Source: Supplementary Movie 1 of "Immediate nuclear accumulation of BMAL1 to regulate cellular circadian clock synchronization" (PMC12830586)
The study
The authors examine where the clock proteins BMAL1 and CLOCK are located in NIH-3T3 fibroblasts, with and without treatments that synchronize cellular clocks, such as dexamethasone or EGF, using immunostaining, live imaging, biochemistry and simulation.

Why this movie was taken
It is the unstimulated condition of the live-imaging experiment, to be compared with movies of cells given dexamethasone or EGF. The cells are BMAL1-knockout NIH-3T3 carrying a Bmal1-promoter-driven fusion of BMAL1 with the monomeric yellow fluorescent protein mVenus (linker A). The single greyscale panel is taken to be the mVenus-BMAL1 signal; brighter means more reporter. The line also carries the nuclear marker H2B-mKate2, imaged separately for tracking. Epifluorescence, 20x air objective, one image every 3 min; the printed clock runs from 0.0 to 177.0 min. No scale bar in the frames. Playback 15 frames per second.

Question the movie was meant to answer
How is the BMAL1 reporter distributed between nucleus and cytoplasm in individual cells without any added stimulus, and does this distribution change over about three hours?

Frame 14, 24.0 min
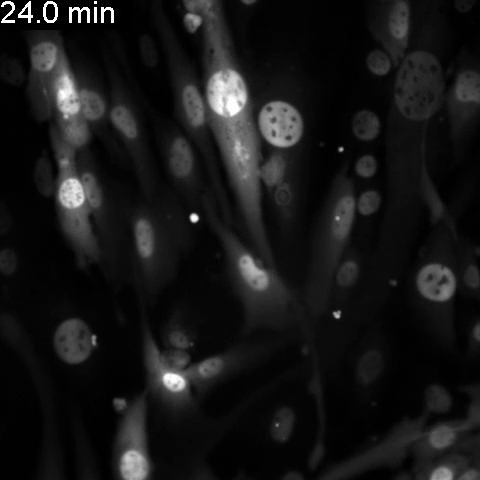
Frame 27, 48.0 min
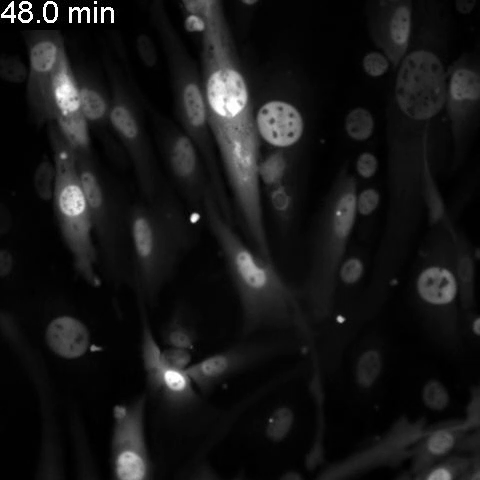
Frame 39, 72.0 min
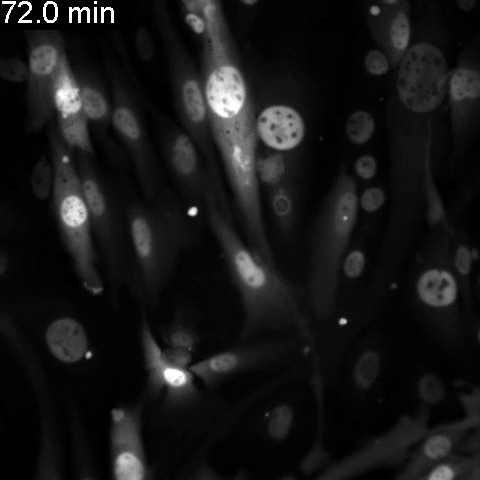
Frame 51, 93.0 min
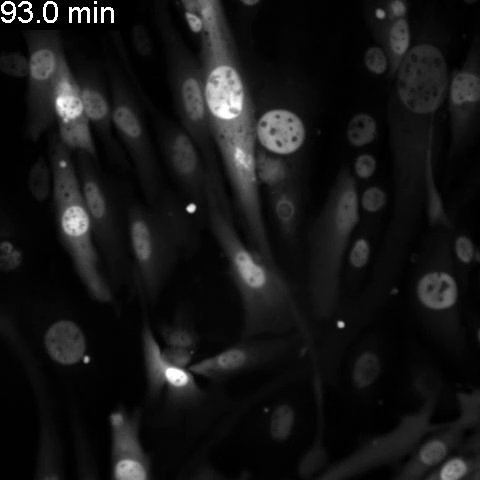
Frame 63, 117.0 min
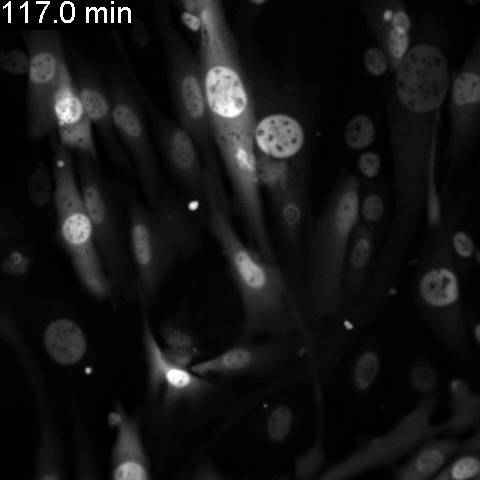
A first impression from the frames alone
One unstimulated fibroblast empties about a third of its nuclear BMAL1 twice and refills with similar kinetics each time. Seen: the nuclear signal drops within one three-minute step at 3-6 min and again at 111-114 min. Each time a spindle-shaped cytoplasm appears around it. The nucleus then regains half the loss in roughly 25-30 min by the earlier estimates. The nucleus is more elongated before the second event than at the start. Established: nuclear-envelope rupture gives fast leakage followed by slower repair and re-import. Inference: this cell has a recurrent weak site, and the refilling phase is a natural readout of net BMAL1 import in one cell. A repeated export pulse remains possible. The background predicts only shuttling or a stimulus response, not abrupt reversible dumping.

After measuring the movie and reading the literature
Cell nuclei abruptly spill and refill clock protein
In one unstimulated mouse fibroblast the nucleus twice spilled about a third of its tagged clock protein BMAL1 within three minutes and refilled in under 40 minutes; similar spills occur in a few cells of each movie, including both cells that appear to be the ones the paper arrows as examples of Dex-driven nuclear accumulation.

The cause of these events is untested: no inert nuclear protein, rupture marker, export inhibitor or H2B channel is available in the released movies. What is seen is solid.

A small fibroblast in the unstimulated movie loses roughly a third of its mean nuclear BMAL1 signal between two consecutive images while a spindle-shaped cytoplasm lights up around it. It refills, holds steady for about an hour, and does it again: 57.5 to 41.6 at 3-6 min, 59.0 to 38.9 at 111-114 min. Nuclear area barely changes and signal around the whole cell falls only 2% and 8%. Other nuclei show a median step of zero, so focus, exposure and bleaching do not explain it. Recovery takes 39 and 36 min, but the second refill overshoots, and the nucleus stays elongated throughout it. 'Similar kinetics' and 'shape predicts rupture' are therefore only partly right.

It is not a single odd cell. Sudden nuclear loss with cytoplasmic gain gives 11, 11 and 9 candidates in the unstimulated, Dex and EGF movies, against 1, 1 and 4 mirror events. Some are rejected by eye; a few per movie are convincing.

Transient rupture with resealing and re-import is the best inference, about 70%: the signature and recovery times match published ruptures in lamin-deficient cells. A regulated exit like the YAP 'localization-reset' stays possible, about 22%. No weak site was resolved, and the refill is not a clean import rate.

The larger consequence lies in the Dex movie. Fig. 3b arrows four cells as examples of nuclear accumulation. Both Dex ones, matched by eye, start bright, dump and refill. The large nucleus falls from 85 to 34 while its cytoplasm rises from 19 to about 30, then climbs to about 100. The small one falls from 48 to 32 across frames 30-33 and climbs to about 60. The figure's '0 min' panel resembles the emptied state. Neither EGF cell shows a recorded dump. The small cell's loss coincides with the only field shift in the Dex movie, at frame 31, perhaps the moment of addition; I cannot tell a disturbance from a response.

This concerns two illustrated cells. The population result rests on many cells, immunostaining and fractionation, and is not overturned. Scoring by maximum fold change would, however, count refilling cells as positive. I found no description of the dumps in the text and figures read, and no paper joining rupture to BMAL1. The authors' H2B images and an inert NLS reporter would decide the cause.

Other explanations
1) Regulated export pulse, like the YAP 'localization-reset' (PMC7486942: fast exit, re-entry over 0.5-2 h, calcium or actomyosin driven): about 22%. For: same time course in single cells; one Dex loss coincides with a field disturbance. Against: exit within 3 min, partial equalisation rather than nuclear exclusion. Not excluded.
2) Focus or nuclear tilt: about 3%. Against: reciprocal cytoplasmic rise, stable area and sharpness, still neighbours.
3) Mitosis, death or overlap: under 3%. Outline persists, no rounding, twice in one cell.
4) Global illumination or splice artefact: under 1% for the target. The same test does detect one: EGF frame 31, all nuclei -38% then +26%, with a field shift there and in Dex frame 31.

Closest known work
Nearest: PMC4962089 (opened, passages): repeated spontaneous ruptures in lamin A/C-deficient cells, sudden >20% loss of nuclear NLS signal, then recovery. Same signature; differs in lamin-deficient cells and an inert reporter. Left as new: the same signature in a BMAL1 reporter in NIH-3T3, and its presence in the cells chosen to illustrate Dex-driven accumulation.
PMC7486942 (opened, passages): YAP localization-resets; same time course, regulated, different protein.
PMC8657813 (opened, passages): rupture and BROX/ESCRT repair in HT1080; mechanism only.
PMC7217492 (opened, passages): Venus::BMAL1 knock-in, strongly nuclear; no abrupt loss in the passages read.
PMC13761373, PMC6347605 (abstracts only): blebs with multiple ruptures; RAE1/NUP98 and BMAL1 shuttling.
Searches joining rupture and clock proteins gave no match.

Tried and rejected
Global exposure or focus change at the target events. Duplicate frames read as steps. Chance fluctuation (mirror detector). Identical refill kinetics. Elongation as trigger. First two attempts on the small arrowed Dex nucleus measured the wrong place (a bright neighbour; the nuclear edge); corrected in checks. Synchronised bursts of dumping: no frame with a large excess, at most 2-3 candidate falls per frame, so no claim that stimulation triggers dumps. Numerical registration of Fig. 3b: figure file not reachable, matched by eye only.

